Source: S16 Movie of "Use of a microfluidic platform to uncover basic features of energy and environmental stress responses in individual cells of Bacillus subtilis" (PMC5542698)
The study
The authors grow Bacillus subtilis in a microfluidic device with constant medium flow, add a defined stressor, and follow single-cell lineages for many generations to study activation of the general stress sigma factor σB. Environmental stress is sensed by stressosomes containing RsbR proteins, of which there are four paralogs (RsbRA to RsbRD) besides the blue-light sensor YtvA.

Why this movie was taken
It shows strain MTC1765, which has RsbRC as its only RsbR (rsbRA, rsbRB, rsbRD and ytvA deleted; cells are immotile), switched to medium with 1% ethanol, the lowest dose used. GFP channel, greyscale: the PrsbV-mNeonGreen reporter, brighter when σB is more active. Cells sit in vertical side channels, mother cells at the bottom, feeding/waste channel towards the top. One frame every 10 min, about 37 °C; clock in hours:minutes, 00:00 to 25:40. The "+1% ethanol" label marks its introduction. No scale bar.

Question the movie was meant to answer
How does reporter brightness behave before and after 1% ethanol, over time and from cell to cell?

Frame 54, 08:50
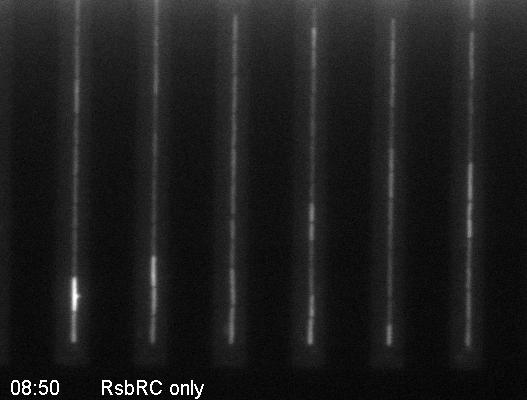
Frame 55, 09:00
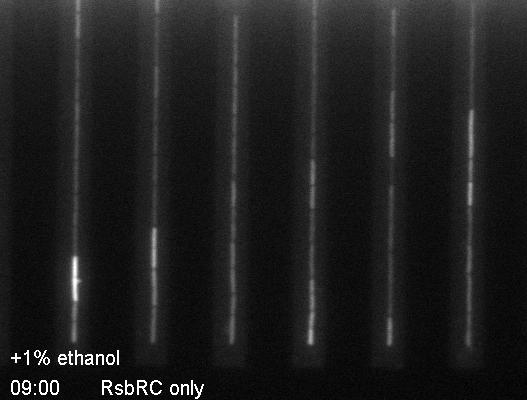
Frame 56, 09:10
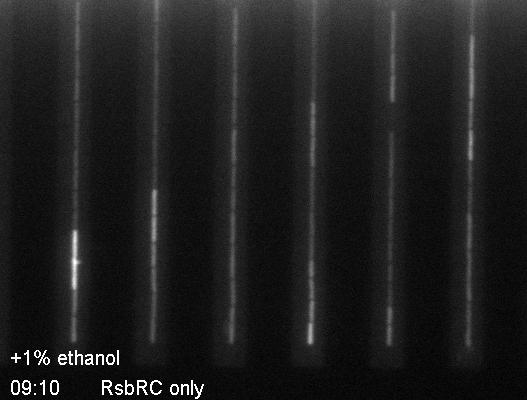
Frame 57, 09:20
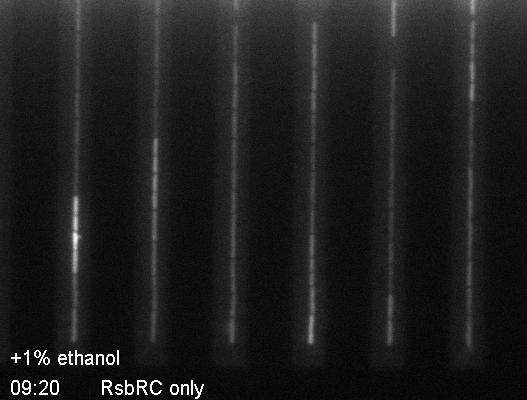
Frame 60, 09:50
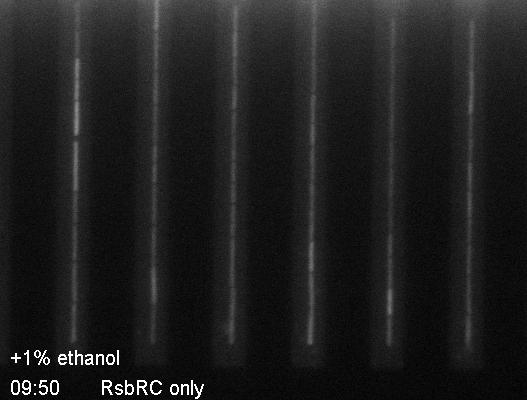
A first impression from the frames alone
The strongest responder to the shared trigger carries a side bulge, and only its central bulged part is lost. Seen: the bulge is visible at 08:40 as this cell brightens far above its relatives. By 09:20 the bulge lies in a short segment between growing relatives, and at 09:30 that segment alone is missing while both flanks remain bright and keep growing. Inference: an existing envelope defect may sensitise a cell to a mild common stress, and septation may then confine the damage so that relatives survive. Alternatively the bulge formed earlier and became visible only when the reporter rose.

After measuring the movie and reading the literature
Bulged bacterium flares bright, then alone disappears
One bacterium with a small side bulge lit up most strongly in a brief stress pulse and its bulged segment alone then vanished, but none of five other laterally deformed cases flared this way and three other strong flares began in straight cells, so the bulge is not shown to cause the flare.

Not tested first: no phase, membrane or red-channel movie is available, so a wall defect, lysis and the age of the bulge are inference.

The observation holds for one cell. In file 1 of S16 a small right-hand protrusion travels with a cell for five frames at 17-26% of neighbouring brightness. The body reaches 3.8 times its file's median, the highest of six files in this pulse. At 09:20 axial minima bound an 18-pixel segment holding the bulge; at 09:30 a 19-pixel stretch is empty, and both flanks lengthen. Faint signal stays in the gap, 17 against 3 in empty space.

The trigger was not ethanol. All six files rise 20-10 min before the label, and new medium needs about 50 min to arrive. S5 and S7 Figs show the same bump at time zero. A handling or flow disturbance is likely, but inferred.

Does the bulge explain the strength? Six other laterally deformed cases were measured. None reached twice its file: S9, the RsbU-lacking strain, 0.8-1.1; S15 1.3-1.5; a hooked cell later in S16 1.2-1.6; three in S17 between 0.9 and 1.5. Two of these stand in already bright files and several are bent cells rather than bulges, so the comparison is imperfect. Conversely, three other large flares in S16 began in cells of ordinary width, before clipping. These cells later look swollen, but only in clipped frames, so that cannot be judged.

A protrusion followed by a gap occurs in 3 of 7 cases: the target, the S16 hook and S9. S9 shows it without a flare, though its gap is only partly dark and the stretch was dim a frame earlier. The other cases left through the top, straightened, or shed a blob.

Against my reading: the only clear bulge is also the brightest of six, a one-in-six coincidence; three of six deformed cases are mildly bright; and S9 cannot test sensitisation because it lacks the relevant branch. The authors link dying cells to spurious peaks, and one flaring mother vanishes without a visible bulge, so a dying cell showing both signs is the main rival.

Nearest known work is prophage-made wall holes with protrusion and death in B. subtilis. What remains is one co-occurrence. Survival of the flanks fits septa isolating the loss, but needs no special mechanism. Interest is low, chiefly a warning that isolated bright peaks can belong to abnormal cells.

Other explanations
A. An envelope defect sensitised this cell to the shared trigger (first reader): about 12%. For: brightest of 6 files and the only one bulged (1 in 6 by chance). Against: 0 of 6 other deformed cases at 2x or more; 3 of 3 other large flares started in straight cells. Not excluded, since no other small bulge coincided with a trigger in an RsbU-positive strain.
B. Flare and bulge are both signs of a dying cell: about 20%. For: Methods link spontaneous death with spurious reporter peaks; the file 5 mother flares, then vanishes between f89 and f90. Against: the flanking bright cells survive; the file 1 and file 4 late bright lineages are still present at the last frame; all six files share the pulse.
C. Debris or a second cell beside the file: about 5%. Against: it tracks one site for five frames with a near-constant ratio and goes with that compartment. In S17 file 2 a comparable blob did separate and stay at one row while the file moved on, so such objects exist.
D. Extrusion into the side space instead of lysis: unresolved, overlaps the above. For: cells arc or loop sideways and are carried out in S15 and S17 file 0. Against: the side space in f58 has no bright displaced object (max 37, against 32 in f52).
E. Exposure or focus artefact: below 2%.

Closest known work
Nearest: PMC5589764 (opened): in B. subtilis, PBSX prophage endolysin opens holes in the wall, membrane protrudes and the cell dies, also in a minority of wild-type cells. Same: side protrusion then loss. Different: no sigma-B reporter, pads and membrane dye, neighbours also affected; in our movie the flanks survive. PMC5542698 (source, opened): same reporter and device, death linked to spurious peaks, no bulge described. PMC9765535 (opened, 29): repeats the statement on death and spurious peaks and adds clogs or flow stoppage. PMC10900884 (opened, 30) and PMC13270295 (opened, 28): no match in the passages read. Left as new: only the single co-occurrence of a bulge, the largest flare and loss of that one segment between surviving flanks.

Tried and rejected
Dating the bulge before the flare: f52 suggestive only. Swelling as a common feature of bright cells: bright mothers in files 1, 4 and 5 look wide or club-shaped, which would have contradicted me and was flagged by the detector at z 6-13. But width exceeds 5.5 px almost only in frames with 10-25% clipped pixels, and unclipped frames of the same flares give 5.0-5.3 px, as in controls; swelling at peak brightness therefore cannot be judged. Automatic protrusion detector: many hits in S12 and S17 are tilted cells. Automatic gap detector: also flags washed-out file tops. S9 gap: 25.7 in the gap, 62.7 occupied, 12.7 empty, so not fully dark, and the stretch was already dim (42.8) in f57: weaker than the S16 gap. Ethanol as trigger: rejected by timing. File-wide integrated signal: withdrawn.

